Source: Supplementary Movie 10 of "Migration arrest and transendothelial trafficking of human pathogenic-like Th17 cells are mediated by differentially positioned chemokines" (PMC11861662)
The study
The authors sort subgroups of CD4+ T cells from the blood of healthy human donors by their chemokine receptors, perfuse them over cultured human endothelial cells in flow chambers, and test which receptors and ligands affect how the T cells behave there.

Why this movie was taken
It is the control for an antibody-blocking experiment against CCL20, the ligand of CCR6. The T cells are CCR6+(high) CCR2+. The monolayer is human umbilical vein endothelial cells (HUVECs) activated with TNF-α for 18–20 h on fibronectin, and pretreated with control IgG instead of anti-CCL20. Single panel, transmitted-light DIC, 20× objective, with no fluorescent marker; grey relief shows cell shape only. T cells are perfused at 37 °C at a shear stress of 0.75 dyne/cm² for 4 min, then 3 dyne/cm² for 16 min. Flow direction is not stated. The printed clock runs from 0 to about 20 min; the file has 99 frames, on average about 12 s apart. Scale bar 50 µm.

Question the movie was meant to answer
How do these T cells interact with the activated endothelial monolayer under flow when CCL20 is not blocked?

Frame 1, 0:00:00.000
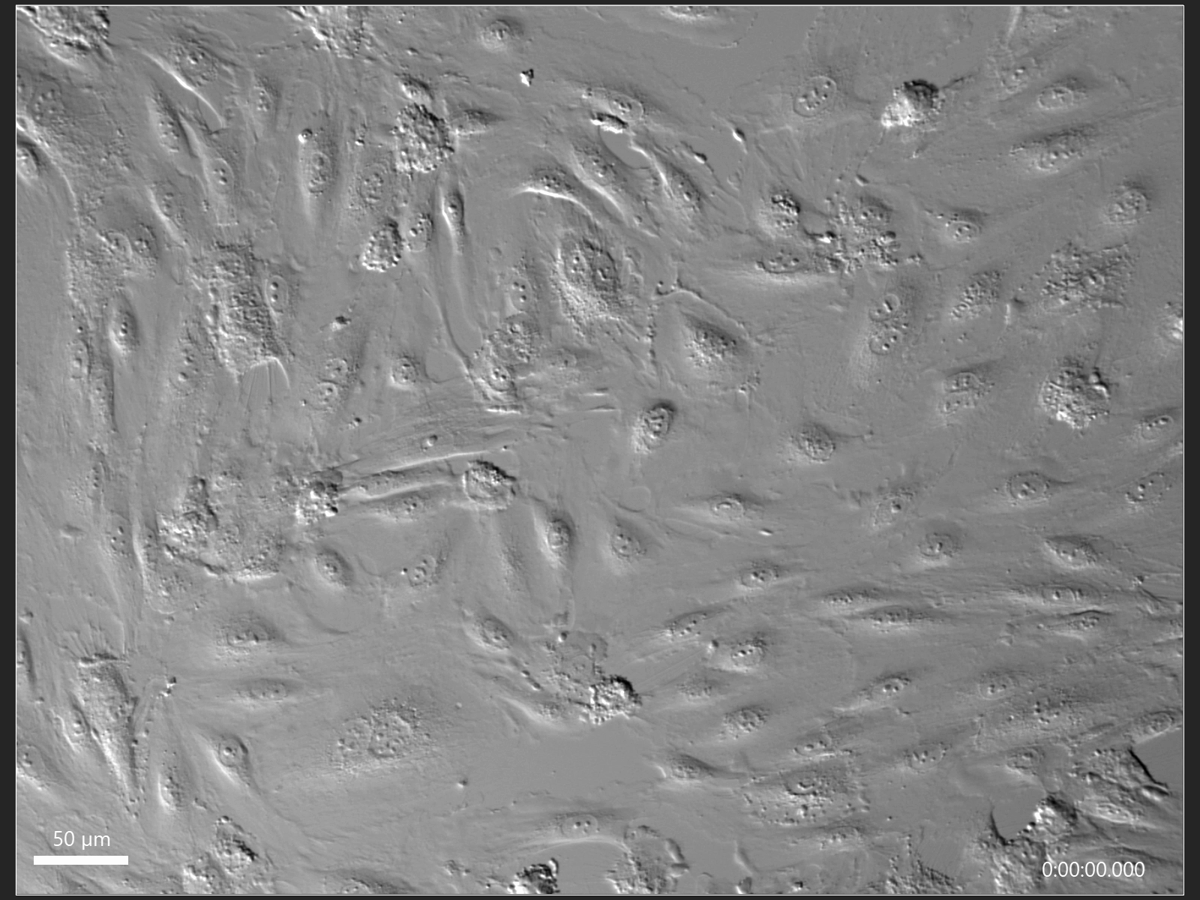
The HUVECs here stand in for the wall of an inflamed venule: after 18–20 h of TNF-α, such cells are known to display E-selectin, VCAM-1 and ICAM-1 and to make chemokines, including CCL20. In other flow systems, T cells tether and roll on selectins and VCAM-1, then chemokine signals through G-protein-coupled receptors activate their integrins, so they arrest, flatten, crawl and may squeeze beneath the endothelium. The CCR6+(high) CCR2+ T cells can read CCL20 through CCR6, and control IgG leaves that ligand free, so this run sets the baseline for the blocking experiment. The low shear favours capture; the later rise to 3 dyne/cm² will test how firmly captured cells hold.

At time zero the endothelium is essentially alone, with no clearly identifiable T cell on it. The HUVECs are spread thin, with nuclei and nucleoli standing out in relief, and many are elongated in locally aligned groups, a shape typical of TNF-α-activated endothelium. The layer is not perfect: several cells are contracted and coarsely granular, probably stressed or dying, and smooth areas near the lower edge may be bare fibronectin. Adhesion molecules and chemokines are invisible in DIC, so activation is inferred from the treatment.

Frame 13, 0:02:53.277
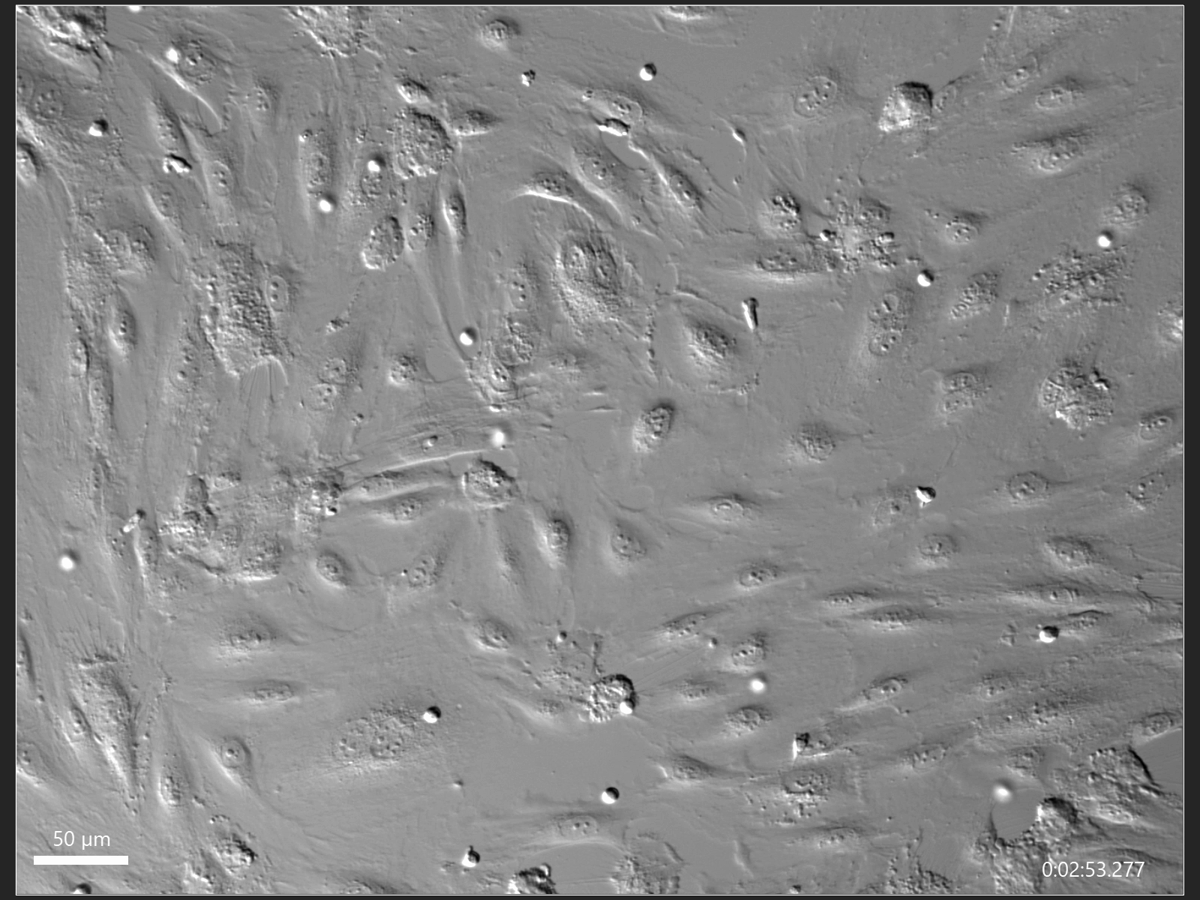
The T cells have arrived and the endothelium is capturing them at low shear, with some moving from brief contact to firm arrest within about two minutes. The first T cells appear between about 0:29 and 0:58, and roughly twenty are now in the field. Many round ones are in new places from one moment to the next, so they are probably rolling, briefly tethered or just passing; the spacing cannot separate these, and blurred ones are likely above the layer.

Others hold their place. One T cell on the left was round at 0:58 and has since flattened and stretched out almost where it landed; others that stopped by about 1:55 are also losing their round shape. This fits integrin activation followed by actin-driven polarisation. Free CCL20 acting through CCR6 could supply the signal, but other chemokines could too, and this control alone cannot distinguish them.

The HUVEC layer is little changed, and no T cell has clearly gone beneath it.

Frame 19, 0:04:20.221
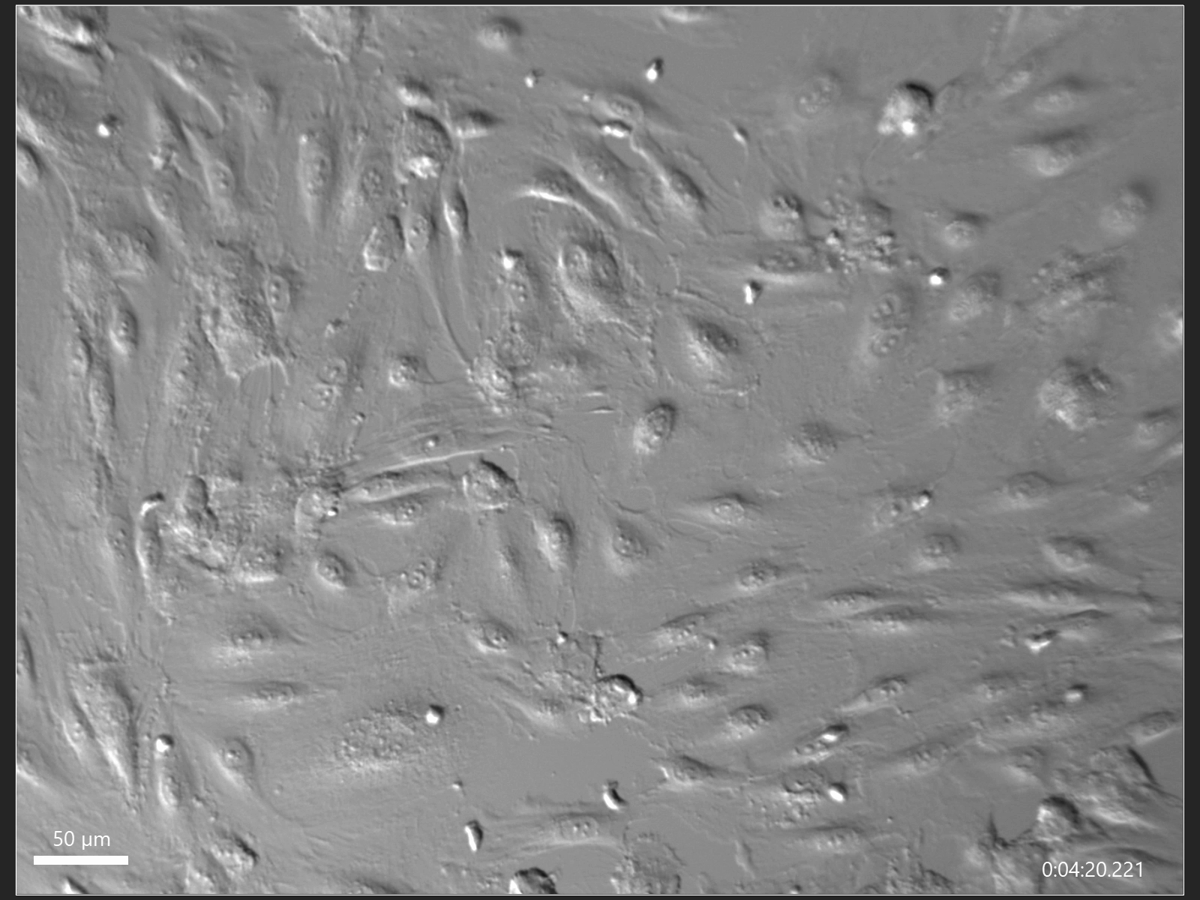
The rise to 3 dyne/cm² at about 4 min sorts the T cells by how firmly they are attached. Up to 3:51, round cells keep arriving and leaving from moment to moment; by 4:05 nearly all of these transients have gone, while most cells already holding their place stay. The stronger flow probably breaks short-lived bonds or carries unattached cells past, although a smaller supply of incoming T cells could contribute.

Those that remain probably hold on through activated integrins. Several, arrested since 3:22–3:36, resisted the change while still fairly round, so full spreading is not needed. Others have polarised: a few elongated cells have moved roughly 10–15 µm, in differing directions, which suggests active crawling rather than drag by flow. One arrested near the upper left has flattened and lost relief, possibly the first step toward going beneath the endothelium, but the slight focus shift at 4:20 leaves that unproven.

The HUVEC layer stays in place under the higher shear.

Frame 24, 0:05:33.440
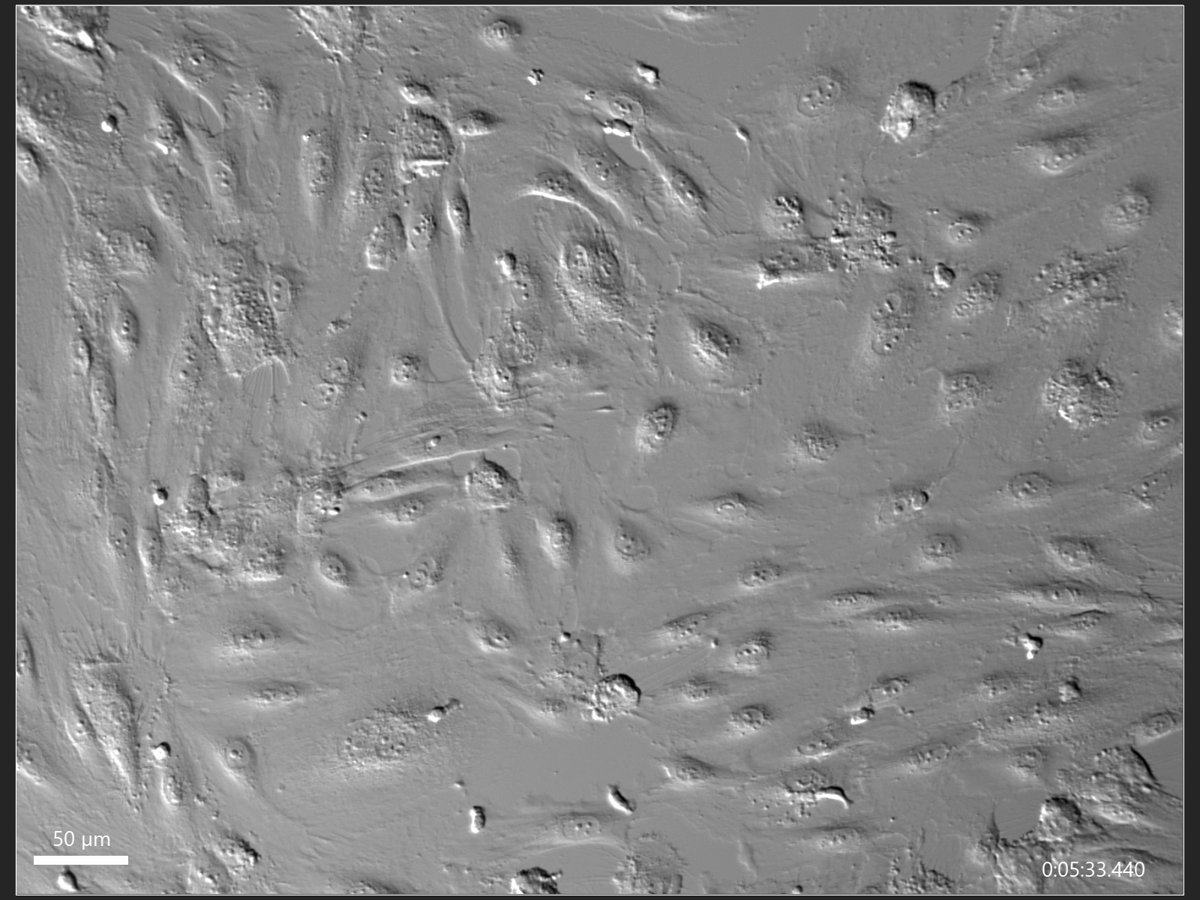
The T cells held under the higher shear are now mostly polarising and crawling, with very few newcomers, so the system has moved from capture to searching the endothelial surface. One near the lower right keeps its contact and advances steadily about 15–18 µm in 73 s past a HUVEC nucleus, a pace typical of integrin-dependent lymphocyte crawling. Another nearby changes from round to a long crescent by about 5:04. A third, lower centre-left, has put out a narrow extension, and others only change outline in place. Actin-driven protrusion, coupled to bonds such as LFA-1 with ICAM-1, probably drives this; neither is visible here.

Several cells have lost the bright, rounded relief they had in the equally sharp view at 4:05, so this is a real change of shape; one beside a HUVEC nucleus at centre-right turns low and dark-edged by about 4:49. They may be flattening or starting to pass beneath the endothelium, but no complete crossing can be followed. The monolayer shows no obvious new gaps.

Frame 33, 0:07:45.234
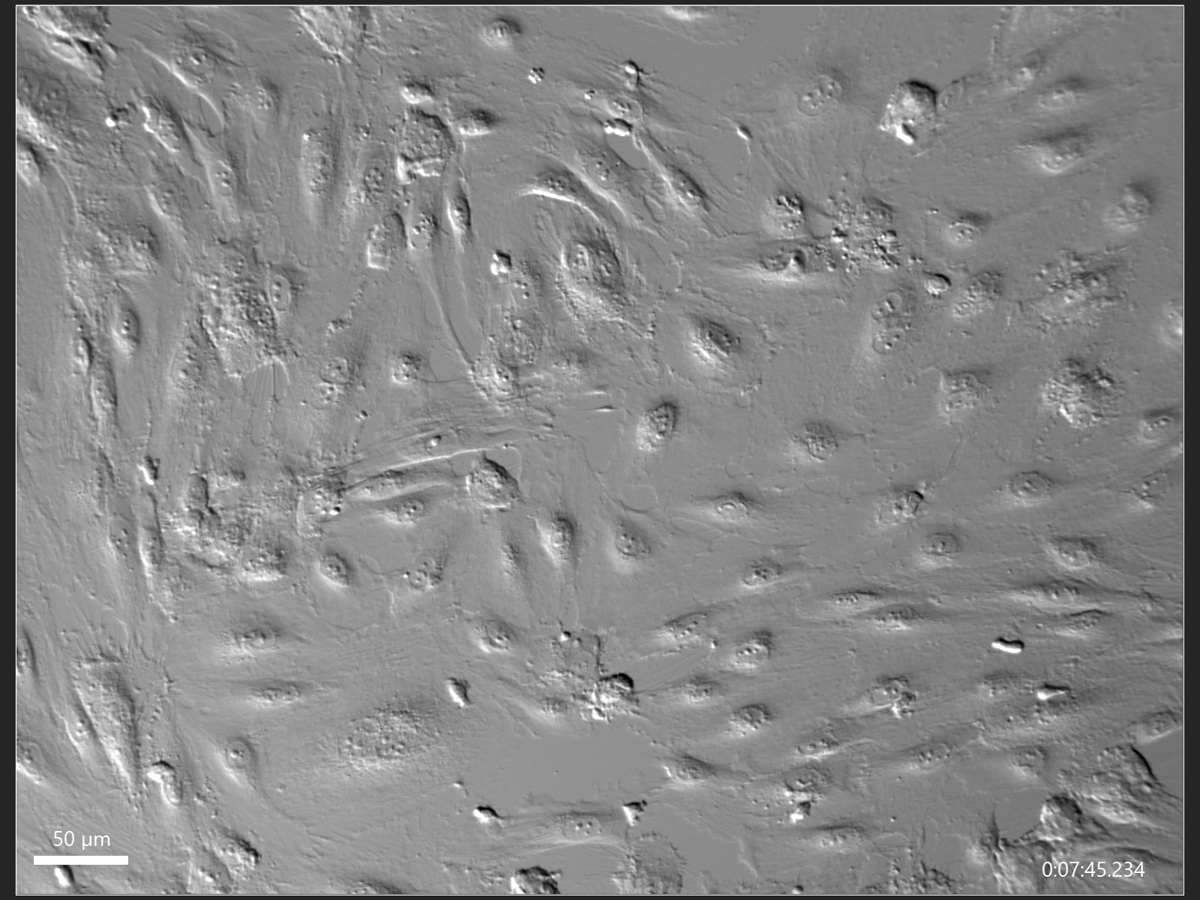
The T cells that withstood the shear rise keep searching the endothelium, each alternating between protrusion, contraction and movement, with no clear newcomers or mass detachment. Near the right edge, a lobed T cell draws into a compact rod between about 6:17 and 7:01 and has moved roughly 13 µm. The long crescent-shaped cell reported earlier contracts by 6:17, then shifts past the neighbouring HUVEC nucleus, so that stretched shape was a passing phase of motility. Others move 10–15 µm in differing directions, which again favours active crawling over drag by flow. Cycles of actin protrusion and myosin contraction probably drive this, with integrin bonds made in front and released behind.

One T cell reaches a HUVEC nucleus by about 6:46, then lingers there as a lobed body whose bright relief has shrunk only slightly by 7:45, so it is most simply still on top. The cell beside the centre-right nucleus persists as a low, dark-edged outline and could be starting to pass beneath the endothelium, but flattening on top would look similar. The monolayer shows no new gaps.

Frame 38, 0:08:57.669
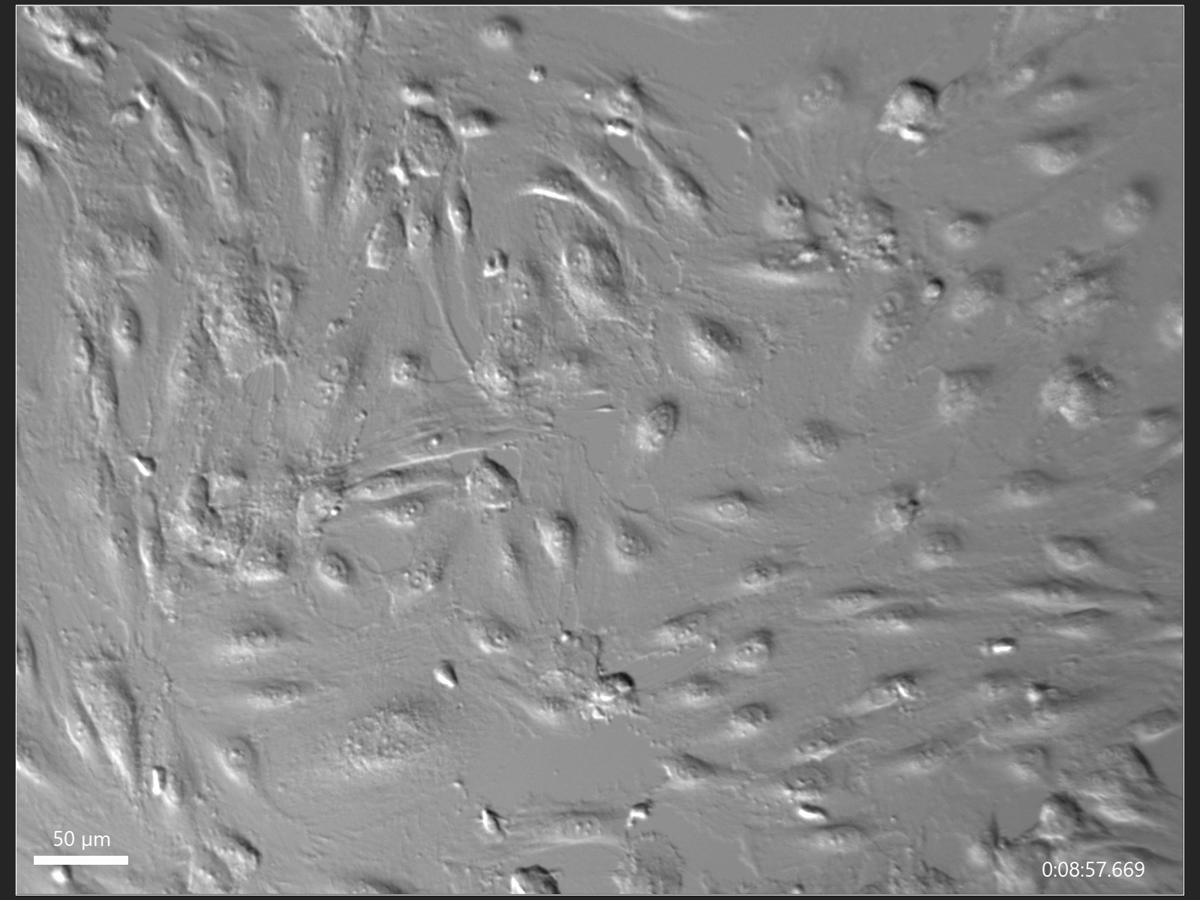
The arrested T cells now remodel more than they travel, as though exploring small patches of endothelium rather than migrating across it. Near the lower edge, a lobed T cell beside a HUVEC nucleus draws out into a smooth rod between about 8:14 and 8:43, then swings to a new orientation by 8:57, shifting only about 7 µm. Actin protrusion on a new side, with release of old integrin bonds, probably explains the turn, although flow could help swing a cell attached at one end. The compact rod near the right edge shortens and moves only about 4 µm, while a T cell at lower centre-left advances roughly 10 µm.

The T cell lingering at a HUVEC nucleus keeps strong bright relief through 8:43, which favours a position on top. The centre-right cell keeps its dark edge and remains unresolved; softer focus at 8:57 makes fading there unreliable. There is no clear mass detachment, so adhesion continues to withstand the higher shear.

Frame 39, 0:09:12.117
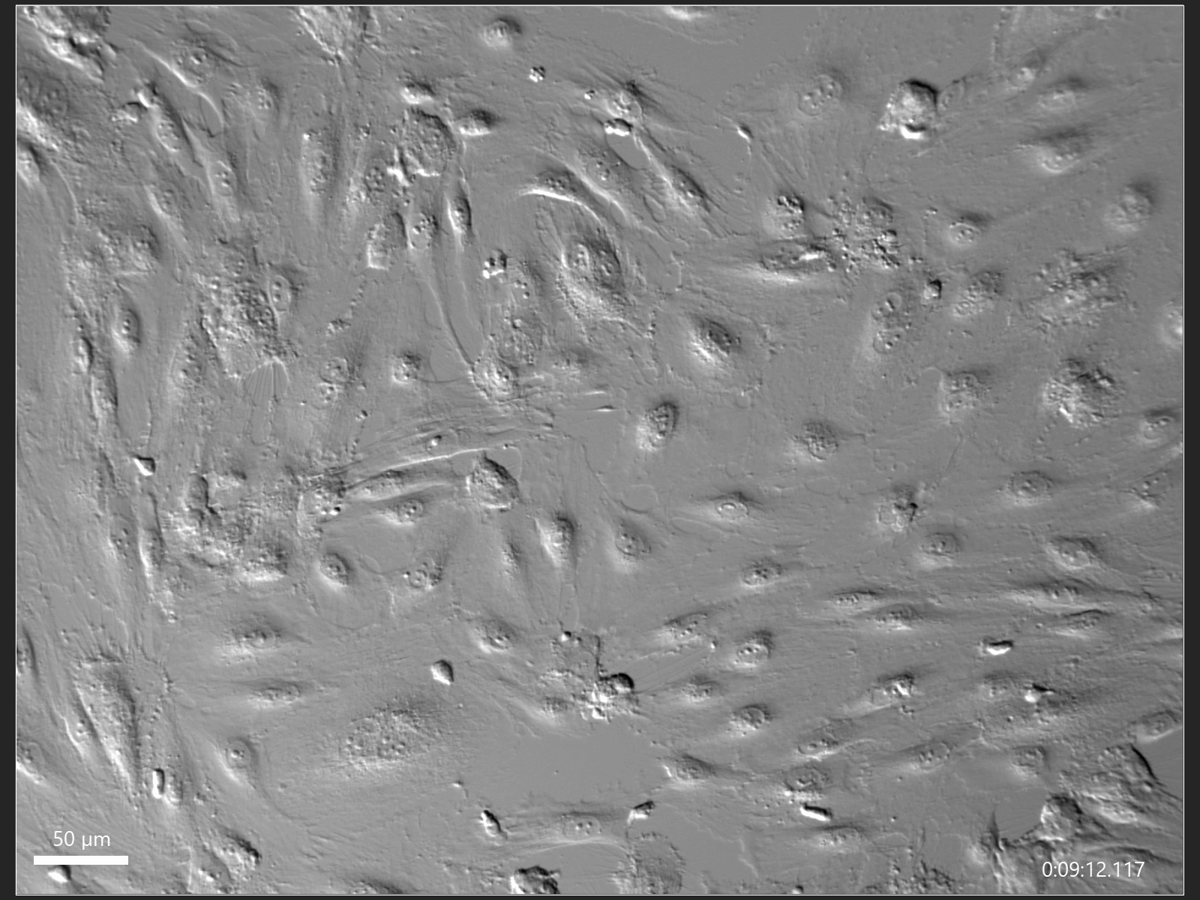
The T cells stay anchored against the higher shear while reshaping locally; none clearly arrives, detaches or travels far in these 14 s. The smooth rod near the lower edge keeps its new orientation beside the HUVEC nucleus, so its turn was not a momentary swing in the flow. The T cell at lower centre-left has drawn in from a teardrop to a rounder body, shifting only about 3 µm, and the short one near the right edge is now slightly bent. Small actin protrusions and myosin-driven contractions probably reshape these cells while enough integrin bonds hold.

Focus has sharpened, so crisper HUVEC nuclei and borders do not signify an endothelial response. In this better view, the T cell at the HUVEC nucleus still has strong relief, which favours a position on top. The centre-right cell has only a small dark edge at its HUVEC nucleus; it can be followed back without a break to a tall, round arrested cell, so it is a T cell rather than debris, either flattened or partly beneath. The monolayer shows no new gap.

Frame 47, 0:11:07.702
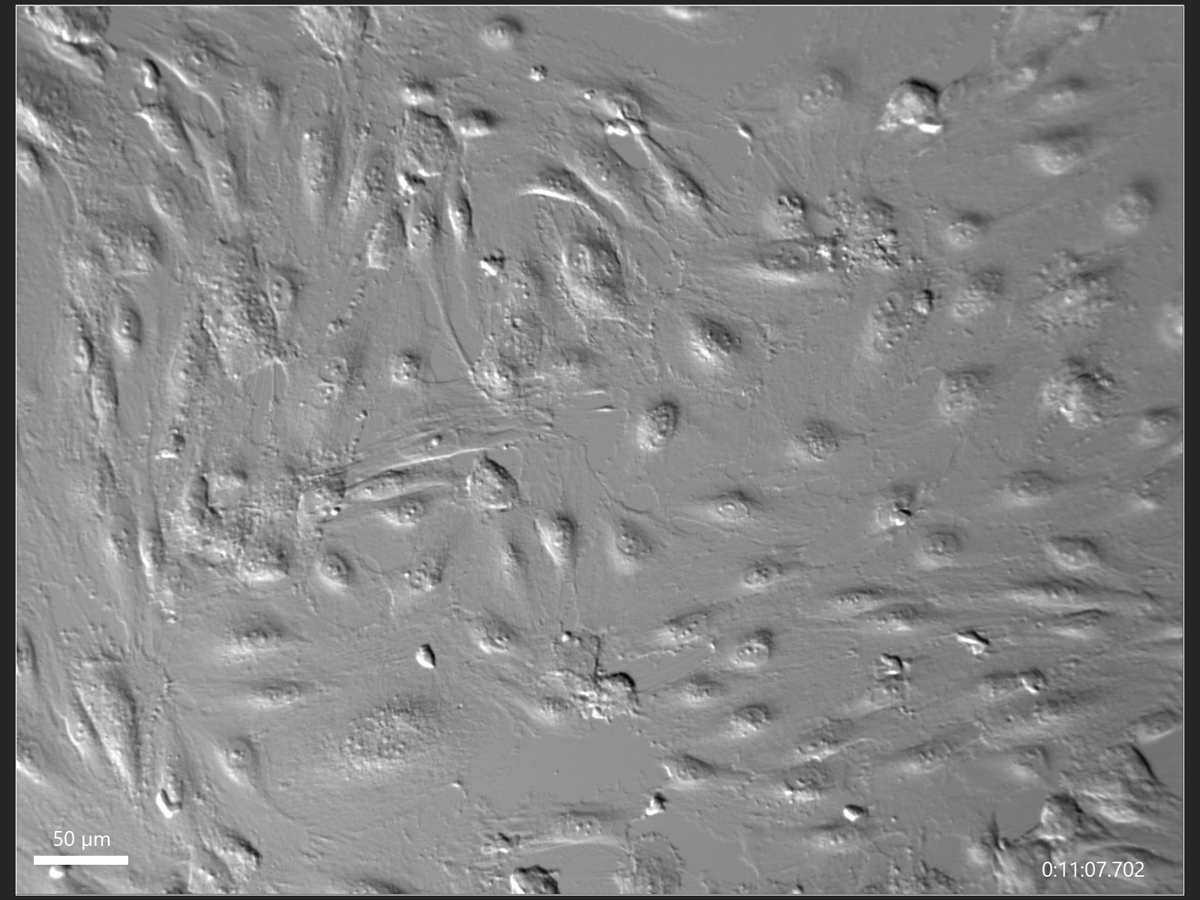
The T cells switch from reshaping on the spot back to crawling, so the local exploration I described around 8:57 was a pause rather than a settled state. The smooth rod near the lower edge leaves its HUVEC nucleus and advances steadily about 20 µm in 115 s, shortening into a compact body. Another near the right edge bends, then stretches thin while moving about 13 µm the opposite way, which flow drag alone would not explain. Renewed actin protrusion with integrin bonds released at the rear probably drives both.

The T cell that lingered at a HUVEC nucleus pushes out a rounded lobe by 9:55 and then moves clear of it, leaving the nucleus visible. This strongly favours a position on top throughout. The centre-right cell edges about 5 µm around its nucleus and regains a small raised body by 10:53, so it is still motile, though its depth stays uncertain.

One T cell near the lower edge flattens and loses relief; spreading or early passage beneath could explain it. The monolayer shows no obvious new gap.

